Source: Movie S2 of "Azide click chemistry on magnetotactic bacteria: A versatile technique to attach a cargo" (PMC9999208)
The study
The authors grow the magnetotactic bacterium Magnetospirillum gryphiswaldense (MSR-1), which can make chains of intracellular magnetic particles (magnetosomes), with a modified amino acid, 3-azido-D-alanine, meant to place azide groups on the cell surface for click chemistry. They examine how this affects the cells.

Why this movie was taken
It is one of a series at different amino acid doses. The caption gives 0.06 mM; the main text lists 0.009, 1.080 and 1.800 mM, so this is probably the middle dose, but the paper does not explain the mismatch. Single greyscale transmitted-light view with no fluorescent marker, from a microscope with triaxial Helmholtz coils (the methods give a 40× water-immersion objective). Once activated, a ±3.5 mT field lies along the vertical (y) direction and switches every 2 s. Frame interval and scale are not given, and no clock or field indicator is seen in the frames supplied. The large bright round object at the right is not identified in the caption.

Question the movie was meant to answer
Do cells grown at this dose swim, and how, if at all, do they behave when the field is switched?

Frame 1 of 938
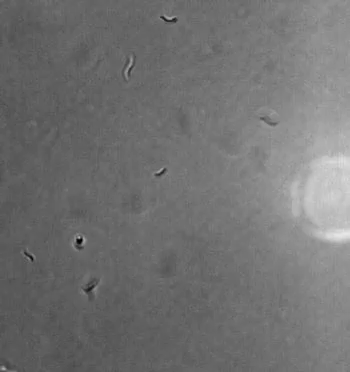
The system is a sparse population of *Magnetospirillum gryphiswaldense*, a spiral bacterium that is both a swimmer and a compass needle. In earlier work on this species, a flagellum at each pole drives the helical body forward and can reverse it, while magnetosomes, membrane-wrapped magnetite crystals strung along a cytoskeletal filament, give the cell a magnetic moment along its long axis. A field only turns that axis, dead cells included; travel needs working flagella. The azido-D-alanine is meant to enter the peptidoglycan wall in place of D-alanine, so the test is whether the altered cells still build a useful chain and swim. With both intact, a switch of the ±3.5 mT field, far stronger than Earth's, should make swimmers turn around.

At this moment the cells share no heading: several short, curved or wavy cells lie across the field axis or oblique to it, and one longer cell lies nearly along it. That fits a field not yet activated, but also cells that are weakly magnetic or stuck to the glass. The longer cell may be elongated or about to divide. Fainter, blurred shapes are probably cells at other depths, and the compact dark body could be a cell seen end-on or a rounded one. A single frame cannot show who is swimming.

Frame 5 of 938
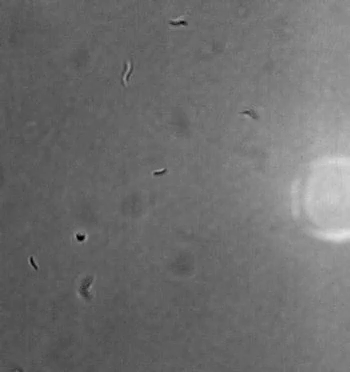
Several of these cells are swimming, so growth with azido-D-alanine has not abolished motility. The curved cell nearest the large round object travels about one body length away from it, the uppermost cell moves toward that object's side, and the long cell and the small cell near the opposite edge advance roughly along their own axes. Bulk flow cannot account for such different headings. As they go, the bends of the long and uppermost cells change shape, probably because a rigid helical body rolls against the torque of its rotating flagella.

The central cell only pivots and changes its curvature, so it may be tethered, idle or pushed about by Brownian motion. One lower cell turns compact and dark, then long and blurred, as if tipping through the focal plane, which favours an end-on cell as the explanation for its compact dark neighbour.

The swimmers share no axis, so nothing yet shows magnetic steering, and the field may still be off.

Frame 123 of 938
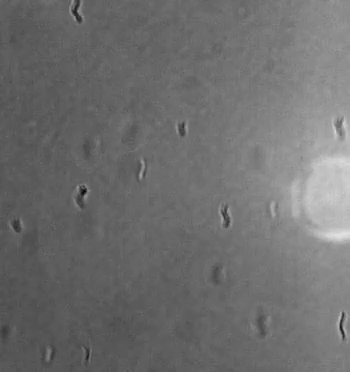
The cells now behave as compass needles. In the first part of the interval they still point in many directions, then within about 20 frames nearly all of them line up along the field axis and stay there, including blurred cells at other depths. Such a shared turn is strong evidence that the field came on and that cells grown with azido-D-alanine still hold enough ordered magnetosomes to be turned.

They also keep swimming. Most advance the same way along the axis while a few go the opposite way, which argues against bulk flow. Opposite travel probably reflects differing magnetic polarity, or which polar flagellum is driving. No coordinated U-turn is evident after alignment, so the response to a field switch remains untested.

The central cell turns about 90° into line and appears to shuttle back and forth, so it was not firmly stuck, as I had allowed. The compact dark cell unfolds into a wavy swimmer, lines up and leaves against the majority, which supports an end-on view. Its lower neighbour, a kinked cell that again looks compact at the end, creeps some four body lengths along the axis while its outline keeps changing, so it moves but does not hold alignment.

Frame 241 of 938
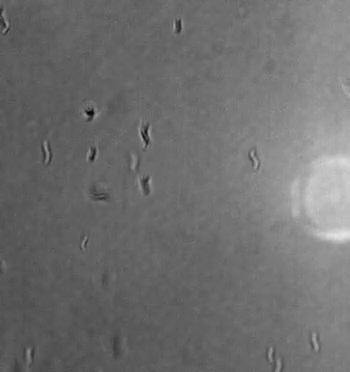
Magnetic torque keeps holding the bodies in line while flagella supply the travel. Nearly all in-focus swimmers stay along the field axis and stream the same way, each covering several body lengths, with newcomers entering behind them. This shared direction suggests a common magnetic polarity, although an oxygen gradient could also bias which flagellum leads. No group U-turn appears, so either the field has not reversed yet or the cells are not following it; steady travel favours the first.

One short cell goes forward, back and forward again while staying aligned, then slows. Its motors probably reverse, since a magnetic flip would turn the body and affect its neighbours too.

The kinked cell, compact in many frames, keeps creeping slowly in the swimmers' direction, about four body lengths in all. Its changing, sometimes two-lobed or branched outline suggests a tumbling malformed cell or two joined cells, with too little net magnetic moment to align. A blurred body lying across the axis may also be weakly magnetic.

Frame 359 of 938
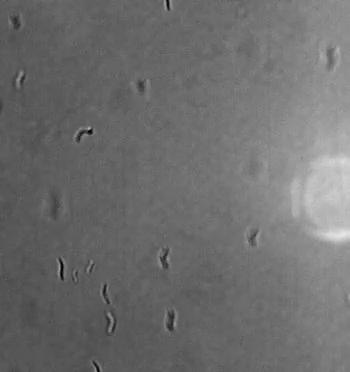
The swimmers now make the U-turns the experiment was looking for, twice. Early in the interval several bodies lie across or oblique to the field axis; then they line up again and the group streams back the opposite way. Later, bodies again swing out of line and the group returns along its original heading; the cell nearest the large round object goes out and back this way. Turning together suggests two field reversals: torque on the magnetosome chain probably flips each cell while its flagella keep pushing. Motor reversal alone would not turn bodies sideways, though one aligned cell seems to back up between turns, probably by that route.

After the first turn, the compact cell and the blurred crosswise cell lag behind their realigned neighbours. Both later come close to the axis, so I was too quick to suspect too little moment for alignment; weak torque or high drag fits better. The compact one unfolds into a wavy body, making it more likely a single bent cell.

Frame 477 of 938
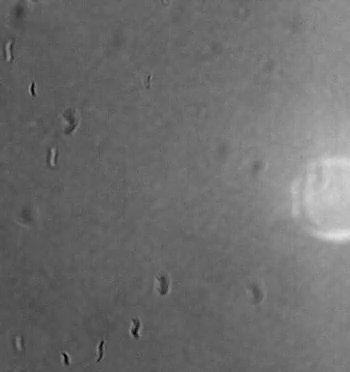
The swimmers repeat the U-turn, which strengthens the case that the switching field steers them. At first they stay in line and continue the heading they had after the last turn. Midway, several bodies swing across or oblique to the axis, and most of the group then streams back, still aligned at the end. One group turn is evident; magnetosome torque probably turns the bodies while the flagella keep pushing.

One aligned cell enters behind the new turn and swims steadily against this stream. Opposite magnetic polarity, or the other flagellum leading, could explain it; bulk flow cannot.

The compact cell's slow drift also reverses. It lies crosswise, becomes ring-like, then blurs, as if turning partly through the depth of the sample; its shape probably adds drag and spoils propulsion. A blurred cell, aligned beforehand, turns crosswise and keeps drifting the old way, so it fails to complete this reversal, probably because its moment is weak for its drag.

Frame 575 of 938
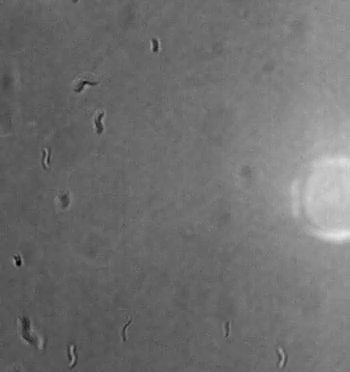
The group reverses twice more, so the U-turn is now a repeatable response. Near the start the stream turns around; it then runs back for many body lengths with bodies aligned, until several cells swing oblique and most head back again, realigned. The turns come at roughly similar spacing, as a periodic field switch predicts.

The path shows how the cells turn. Several sharply focused swimmers shift sideways by up to about a body length in each U-turn, as expected when magnetic torque swings the body while flagella keep pushing; simple backing up would need no such arc. They shift mostly to the same side. Torque is nearly zero when a cell points exactly against the new field, so a small transverse field may choose the turning side, though nearby surfaces could also bias it.

One blurred aligned cell swims against the main stream, so polarity or flagellar choice still differs. The kinked compact cell goes crosswise at both turns, aligns between them, and its drift reverses slightly late: steerable, but sluggish.

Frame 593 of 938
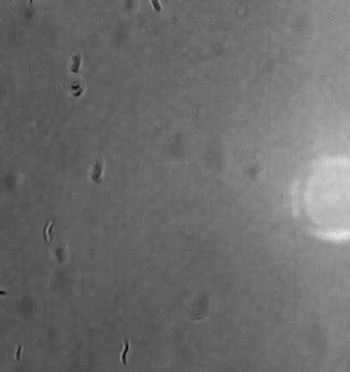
Between reversals, the main stream keeps swimming along the field axis: no group U-turn occurs, so the field direction probably holds. Magnetic torque keeps most bodies aligned, while speed varies between cells. The small swimmer at the edge far from the round object, compact at first and then aligned, covers about five of its body lengths, whereas others manage only one to three. Alignment sets direction, but differences in flagellar thrust and in drag from body shape probably set speed.

One short, aligned cell goes steadily against the stream until it reaches the edge, again ruling out bulk flow as the driver. A larger bent cell also moves against it, but veers sideways and becomes oblique, then crosswise; its shape or weak steering may explain this.

The kinked compact cell barely drifts. Even without a group turn it stays irregular, sometimes nearly end-on or L-shaped, while an aligned swimmer closes in behind it. Tumbling through depth fits, so its alignment is less dependable than I suggested.

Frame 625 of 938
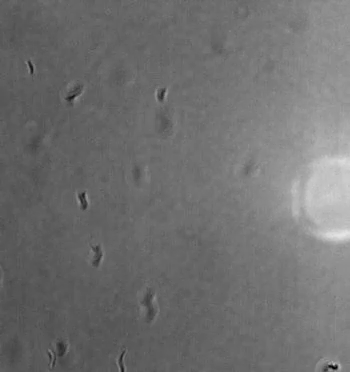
The group stays in the steering phase between reversals: magnetic torque holds the swimmers along the field axis, all the clear travellers keep the earlier heading, and no U-turn occurs. Unlike in the last interval, no clear counter-swimmer appears.

Flagellar propulsion sets cells apart. The swimmer that was closing on the kinked cell overlaps it, passes it and covers about one and a half times the distance of the aligned cell ahead. A pale wavy cell likewise catches up with and passes its neighbour, while the wavy cell ahead of the group barely advances, despite good alignment. Stream-like carriage would not produce such gaps, although drag and depth may contribute. A large blurred cell sharpens as it travels, so it is probably also changing depth.

The kinked cell neither sticks to the passing swimmer nor follows it. It hardly drifts, becoming crescent-shaped and crosswise, then oblique, which supports weak propulsion and unreliable alignment. A blurred cell near the round object also stays put, so it is probably not swimming.

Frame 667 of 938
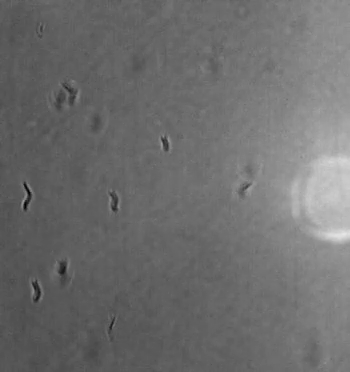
The field-driven U-turn returns: early in the interval the old stream slows as bodies swing oblique or crosswise, then most cells realign and swim back for several body lengths. Many arc toward the round object's side, one by about a body length, so flagella probably keep pushing while magnetosome torque turns them.

I took the stationary blurred cell beside the round object as a non-swimmer; it now turns crosswise and back into line almost in place. That fits torque acting without useful propulsion. The wavy cell that lagged before the turn also turns, but then covers less than half its neighbours' distance, so weak thrust or high drag seems to belong to that cell.

One short cell becomes end-on, probably tipping through depth, then swims aligned against the new stream, consistent with opposite polarity or flagellar choice. Another appears to travel sideways before starting to align. The kinked cell keeps changing outline with little net travel.

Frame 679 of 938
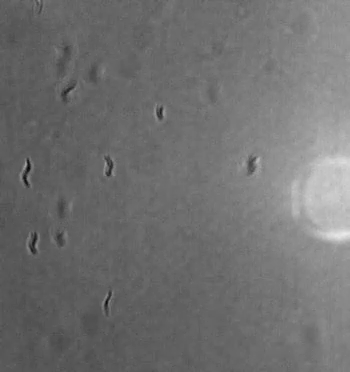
The swimmers remain in the steering phase after the turn: the clear travellers keep its new heading, bodies near the field axis, and no reversal occurs. Near the round object the oblique swimmer catches up with the blurred cell that stays put there. Their outlines merge as it passes, probably at a different depth, so whether its late alignment is finishing cannot be judged.

Thrust and drag again separate the cells. A blurred cell emerges from beneath a darker swimmer and pulls well ahead, covering over twice its distance, while the long wavy cell gains less than one body length. That cell's bends repeatedly switch sides with little change in heading, as expected if the rigid helix rolls against its flagella. A blurred, aligned cell moves slowly against the stream, so bulk flow still cannot explain the travel.

The kinked cell stays nearly in place, passing through crosswise, ring-like and L-shaped outlines while a blurred neighbour slips past without dragging it along. They are probably at different depths. Its flagella may be spinning the bent body rather than driving it forward, though passive tumbling remains possible.

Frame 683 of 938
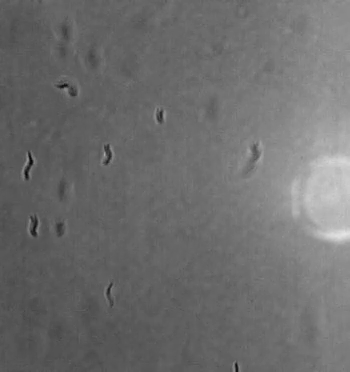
The swimmers remain between field reversals: magnetic torque keeps most bodies along the axis while flagella carry the main stream the same way. One cell has left ahead and another enters behind. Even over this short span, thrust and drag separate them, with some cells gaining most of a body length and the long wavy cell only about a quarter. That cell and the trailing one swap the sides of their bends without turning, as expected of rolling helices. A blurred aligned cell still swims steadily against the stream, while a short one nearby barely backs up.

Near the round object the swimmer begins to clear the stationary blurred cell it was passing. The pair looks like one long body, sharp in front and blurred behind, but the sharp part is the swimmer, still oblique, and the blurred part is the cell that stays put. It drags that cell along no more than flow does, so its travel is its own propulsion.

The kinked cell stays in place but goes from oblique to compact to crosswise and L-shaped. One arm ends sharp and the other blurred, which fits a rigid bent body rotating in three dimensions, whether by flagella or passive tumbling.

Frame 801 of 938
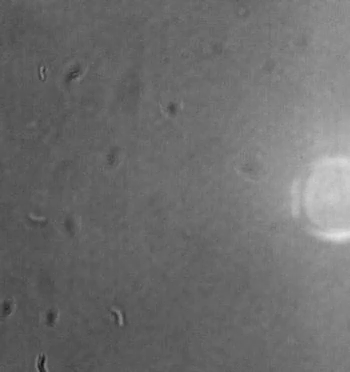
Magnetic torque turns the group around twice. The stream keeps its heading at first; then several bodies hook, tilt or lie crosswise, and most swimmers return along the axis for several body lengths. The second turn falls just before the end: some blurred cells are already realigned and heading back, while a pale cell still lies crosswise and a wavy one is sharply bent. Cells therefore complete the same turn at different times, probably because moment, length and depth differ. The 75 to 80 frames between these turns fit a periodic field better than spontaneous motor reversals.

The long wavy cell curls into a hook at the first turn and realigns, but again covers less than half its faster neighbours' distance. It steers well, so its limit is probably thrust or drag. The blurred cell beside the round object pivots crosswise, back into line, then oblique almost in place, supporting magnetic turning without useful propulsion.

The kinked cell changes outline throughout and drifts less than a body length with the first stream, so its bent body probably still wastes its thrust, if its flagella work.

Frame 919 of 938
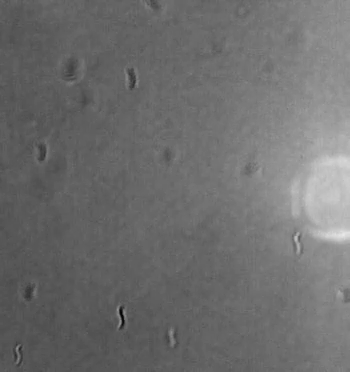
The last slow cells finish the previous turn, and the system makes another one, so magnetic steering still works late in the movie. Bodies realign and stream along the axis; midway, one lies crosswise, another is sharply bent and others are compact or end-on, then most head back aligned. This turn comes about 70 to 75 frames after the last, keeping the earlier rhythm.

The out-and-back trips are almost symmetrical. The long wavy cell ends nearly level with where it began, as does a faster dark swimmer near the edge. Equal legs argue against net flow and fit flagella pushing steadily while magnetosome torque chooses the heading. The long cell covers just over half the faster cell's distance both ways.

Just before the end the long wavy cell does something different: it reverses its travel while its body stays in line, with no group turn. That is what a motor reversal should look like. Another wavy cell is already swimming against the stream.

The blurred cell beside the round object again pivots nearly in place. The kinked cell drifts less than a body length each way with the streams and blurs, probably changing depth: feebly steerable, rather than wholly unresponsive.

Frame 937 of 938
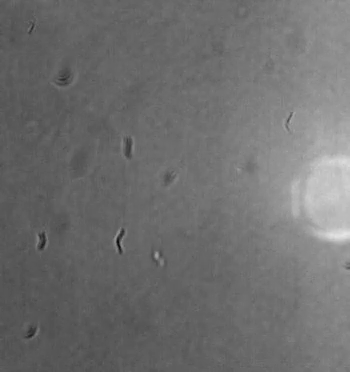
The population ends the movie swimming in two opposing groups along the field axis, with no group U-turn. At least four cells advance several body lengths one way, led by the wavy cell that passes the round object. A comparable number, including two dark cells well away from that object, cover about three to four lengths the other way. Opposing cells in similar focus also make depth-dependent flow an unlikely explanation.

Magnetosome torque probably holds the axis, while the flagella choose the direction along it. The long wavy cell shows this best: it keeps the heading it took on backing up, its body never having turned, so a motor reversal, not opposite polarity, explains why it opposes its former neighbours. It now travels about one and a half times as fast as before it reversed, so its earlier slowness was probably weak thrust rather than body drag. For the others, polarity remains possible.

The two clearest wavy cells swap their bend sides while advancing, as expected of rolling helices, so those bends do not signal a new turn. A pale companion becomes two-lobed and oblique, probably tipping through depth. The blurred cell beside the round object hardly travels.

At this dose, then, cells swim and repeatedly turn with a presumed field switch. Without an untreated comparison here, the movie cannot show whether azido-D-alanine reduces either ability.

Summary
In *M. gryphiswaldense*, known from other work, a magnetosome chain gives the cell a magnetic axis and polar flagella push it. This movie shows steering and propulsion as partly separate functions. At frames 1–5, cells pointed in many directions and several swam independently. Between about frames 45 and 65, nearly all lined up along the field axis, including blurred cells at other depths, so the field probably came on then. Most streamed one way without a group turn through frame 241. Nine group U-turns followed, centred near frames 257, 331, 410, 487, 563, 637, 715, 793 and 863, about 76 frames apart. If that spacing is the stated 2 s, the file runs at about 38 frames per second, and the first heading was held for some 5 s before regular switching. Bodies swung crosswise or arced before realigning, as expected if magnetic torque turns cells while flagella keep pushing. Between turns, bodies mostly held the axis but differed in speed. At 919–937, two groups swam in opposite directions along the axis.

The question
Cells at this dose do swim, in differing directions before alignment (frames 1–5) and for several body lengths between turns, at a median of very roughly five body lengths per second on that time scale. Most also respond to the field, aligning early and then turning at every expected switch. Opposing swimmers rule out bulk flow as the cause of travel. The switch times are inferred from the cells, since no field indicator is seen, and some cells respond sluggishly. The companion movies captioned 0.005 and 0.1 mM show the same alignment and turns about 77 frames apart, with similar typical speeds, so no clear dose effect stands out. Without untreated cells or a scale, none of this can show whether azido-D-alanine reduces either ability. Nor does it confirm the dose or that azide entered the wall.

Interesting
Aligned neighbours swim in opposite directions, most clearly at 919–937. For one long wavy cell the cause is fairly clear: near frame 917 it reverses its travel without turning its body, so its motors probably reversed. Another, blurred cell swims against the stream both before and after the turn at about 487, as a cell of opposite polarity, or one led by the other flagellum, would. Earlier work on this species infers that polar cells and cells that swim both ways along the axis coexist (PMC13154873). Tracking individuals through known field reversals, with labelled flagella and controlled oxygen, would sort them.

Steering and propulsion vary separately. The long wavy cell turns well but covers about half a faster cell's distance (801–919), then travels about one and a half times as fast after backing up, so thrust rather than body drag probably limited it. A blurred cell beside the round object pivots almost in place; weak thrust, drag or tethering are all possible. Killed cells, flagellar staining and comparison of turning rate with speed would test this.

One kinked cell repeatedly changes outline. It creeps about eight body lengths by frame 241, then drifts only a body length or two with each field direction, less late in the movie. It is probably a rigid bent body rotating in three dimensions. Altered cell-wall growth from the D-amino acid is a speculative cause, from one cell. Counting misshapen cells across doses, with D-alanine controls and wall labelling, would test it.

